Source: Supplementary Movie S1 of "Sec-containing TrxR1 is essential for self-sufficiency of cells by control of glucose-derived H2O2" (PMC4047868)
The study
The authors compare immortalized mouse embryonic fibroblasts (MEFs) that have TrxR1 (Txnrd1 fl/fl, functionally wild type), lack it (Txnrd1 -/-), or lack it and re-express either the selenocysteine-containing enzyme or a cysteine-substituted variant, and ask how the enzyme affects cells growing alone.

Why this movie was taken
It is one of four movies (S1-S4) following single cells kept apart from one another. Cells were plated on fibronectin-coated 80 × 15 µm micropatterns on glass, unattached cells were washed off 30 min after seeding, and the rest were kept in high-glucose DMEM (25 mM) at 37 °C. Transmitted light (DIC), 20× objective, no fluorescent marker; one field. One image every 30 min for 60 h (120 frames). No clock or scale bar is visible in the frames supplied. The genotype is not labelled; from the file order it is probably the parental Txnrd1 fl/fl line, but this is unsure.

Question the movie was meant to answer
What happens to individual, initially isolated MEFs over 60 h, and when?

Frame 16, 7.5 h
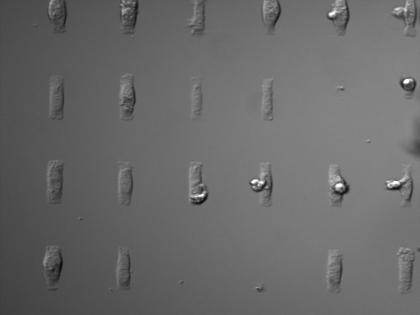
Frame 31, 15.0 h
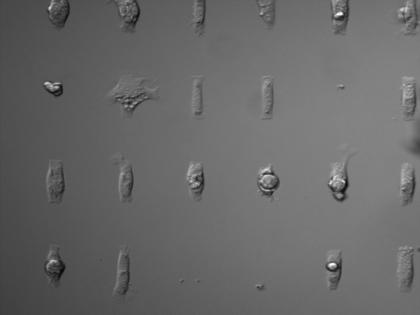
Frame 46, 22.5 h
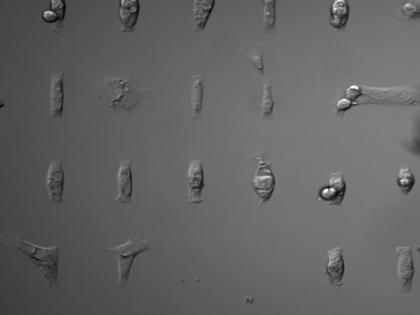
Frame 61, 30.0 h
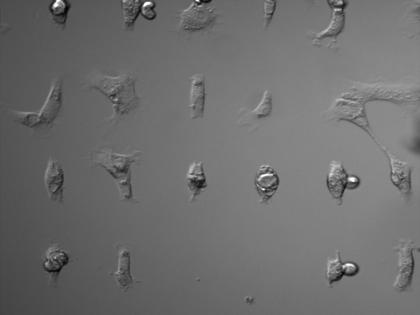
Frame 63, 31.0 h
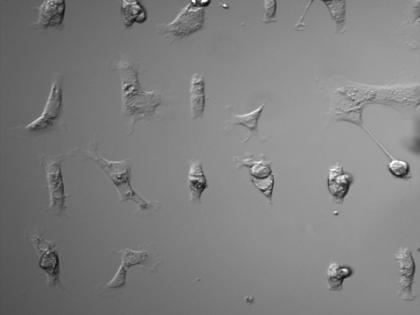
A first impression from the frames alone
Possible complete live cell-in-cell episode: entry, about 30 h of residence and release. A lobed refractile body sits beside the spread cell at 7.5-10 h. It lies over the cell by 11.5 h and is a smooth disc inside a complete outer contour by 13.5 h. The ring-like form recurs through about 44 h. At 38.5-40.5 h the inner body lies against one side of a clear hollow with a crescent of host around it, as expected of a cell in a large vacuole. Two separate stacked bodies are present at 45.5-46 h, and two touching spheres at 49.5 h, followed by a spread form at 51 h. The notes treat entry, residence and exit separately; read together they resemble entosis or engulfment followed by escape. Release of a living cell after so long would be unusual in non-transformed-type fibroblasts, but overlap, a large vacuole or a late division are not excluded in DIC.

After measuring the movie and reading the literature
Possible fibroblast held inside another, release unproven
In one unlabelled movie, one mouse fibroblast seems to enclose a round cell for many hours beside fluid-filled hollows, and two bodies appear later, but the images cannot prove full enclosure or that the same cell came out alive.

What cannot be tested comes first: full enclosure, survival of the inner cell and its identity at exit need z-sections and labels that this movie lacks. There is one candidate event, with no complete repeat in the three other movies, which were not scored blind.

Entry. Fibroblasts were kept on adhesive stripes with non-adhesive glass around them. A smooth oval body appears beside the target cell at 7.0 h, becomes lobed, and sinks into the outline between 10.5 and 12 h. After the unit rounds at 12.5 h, a smooth disc lies inside an unbroken contour at 13.5-15 h. That body and disc are one object is inferred: the body first shrinks to a bright spot. The stripe was already thick before 7 h, with an optical path of 234-428 against mostly 59-164 on five other stripes, so a second or larger cell was probably there from the start.

Residence. The disc's optical path (236-307) is somewhat below that of a free round and a mitotic cell (315, 364), and its width is slightly greater (14-18 against about 12 px). A hollow at 31 h is clearly less dense than its wall. This suits a cell beside fluid. Against it, centre values at 39-43.5 h are low (10-119), so a constant inner cell until 44 h is not shown, and some frames at 24.5-29.5 h are ambiguous. Stripe 5 next door shows round cells simply riding on a spread one.

Exit. Two bodies appear at 45.5-46 h, one spreads, and the other stays round to 49.5 h. A division could make them. In 5 of 6 other divisions both daughters attach within about an hour, but the sixth is unequal, and rounded bodies reappear after two others, so this argues only weakly against division. The pair nests again at 48.5-49 h and ends as one granular mass. Release of a living cell is not shown.

Elsewhere. S3 has one entry-like event without release.

Literature. The source paper scores division, death and arrest and reports no such event. Exit from adherent hosts is known: 4 of 13 inner cells in MCF7, and embryonic stem cells from mouse mesenchymal hosts. Only the cell type and the untreated stripe setting would be new.

Verdict: enclosure at some time is about even (0.5); the complete live episode is about 0.15. The mechanism is untested. Two membrane colours and confocal stacks would decide.

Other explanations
1. Round cell riding on or cupped by a cell that fills its stripe, about 0.3. FOR: non-adhesive surroundings, crowded stripe, stripe 5 does this. AGAINST: smooth concentric contour and hollow with a crescent of host, rare in stripe 5.
2. Uptake of a dying cell or fragment plus a large vacuole, about 0.15. FOR: blebbing f16-21, shrinkage f24-27, low centre values f79-88, granular end state. AGAINST: large smooth disc for many hours (f28-48).
3. One cell with a giant vacuole, disc being its nucleus, about 0.05. FOR: large hollow at f78-84. AGAINST: disc optical path 236-307 exceeds whole-cell maxima on nearly all ordinary stripes.
4. For the exit step only: a division makes the two bodies, about 0.4 (can go with any of the above). FOR: compact unit f90-91, similar widths at f92 (12.5 and 14 px). AGAINST: one body spreads at f94, the other is round until f100 (3.5-4 h). Control, six divisions in the strips: in 5 of 6 both daughters attach within about 0.5-1 h; in the sixth (row 4 stripe 3) one daughter is still round at f87 when the other is flat and then leaves the crop. A round body also reappears at f48 (row 2 stripe 4) and f103 (row 4 stripe 2) after those divisions. Unequal rounding therefore only weakly argues against division.

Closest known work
Nearest: PMC5624876 (passages opened): adherent MCF7, hourly images for 80 h; 4 of 13 inner cells exited, 9 degraded; stages about 1, 7, 3, 3 and over 24 h. Same: adherent homotypic cells, possible exit, long course. Differs: human tumour epithelium, staged with confocal and electron microscopy.
PMC5101832 (passages opened): mouse mesenchymal stem cells internalise embryonic stem cells, which may be released, divide or be degraded. Same: mouse mesenchymal host, release. Differs: different cell types.
PMC5505699 (passages opened): entry during or after mitosis in adherent Cdc42-depleted epithelial cells, daughters included; most inner cells die. Differs: epithelial, depleted, z-stacks.
PMC9102690 (review): 12-18% of internalised MCF7/MCF10A cells released, viable for many hours.
PMC7864402 (passages opened): human fibroblasts engulf dead homotypic cells (about 1% at 4 h, HTKF). Differs: dead prey.
PMC7563411 and PMC8534218 (reviews): escape; residence of 12 h or longer.
Left as new, if real: homotypic mouse embryonic fibroblasts, untreated, on single-cell stripes. Searches 21-27, 34 and 35 (titles and abstracts only) returned no such case.

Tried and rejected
Enclosed-hole detector on inverted DIC: fired in most frames of target and control stripes and on a fixed optical smudge in S3, so it failed its control and is discarded. Two-dimensional inversion maps: streaked along the shear axis, illustration only. Line integrals with sloping baselines (f64, f92 upper, f100 right; partly f63 hollow): no weight on absolute values. Automatic stripe-length calibration: unreliable, so sizes stay in pixels. My earlier use of the division control counted four symmetric cases and left out two; all six are now reported and its weight is reduced. Nucleus counting not attempted (no marker, 420 x 315 px).

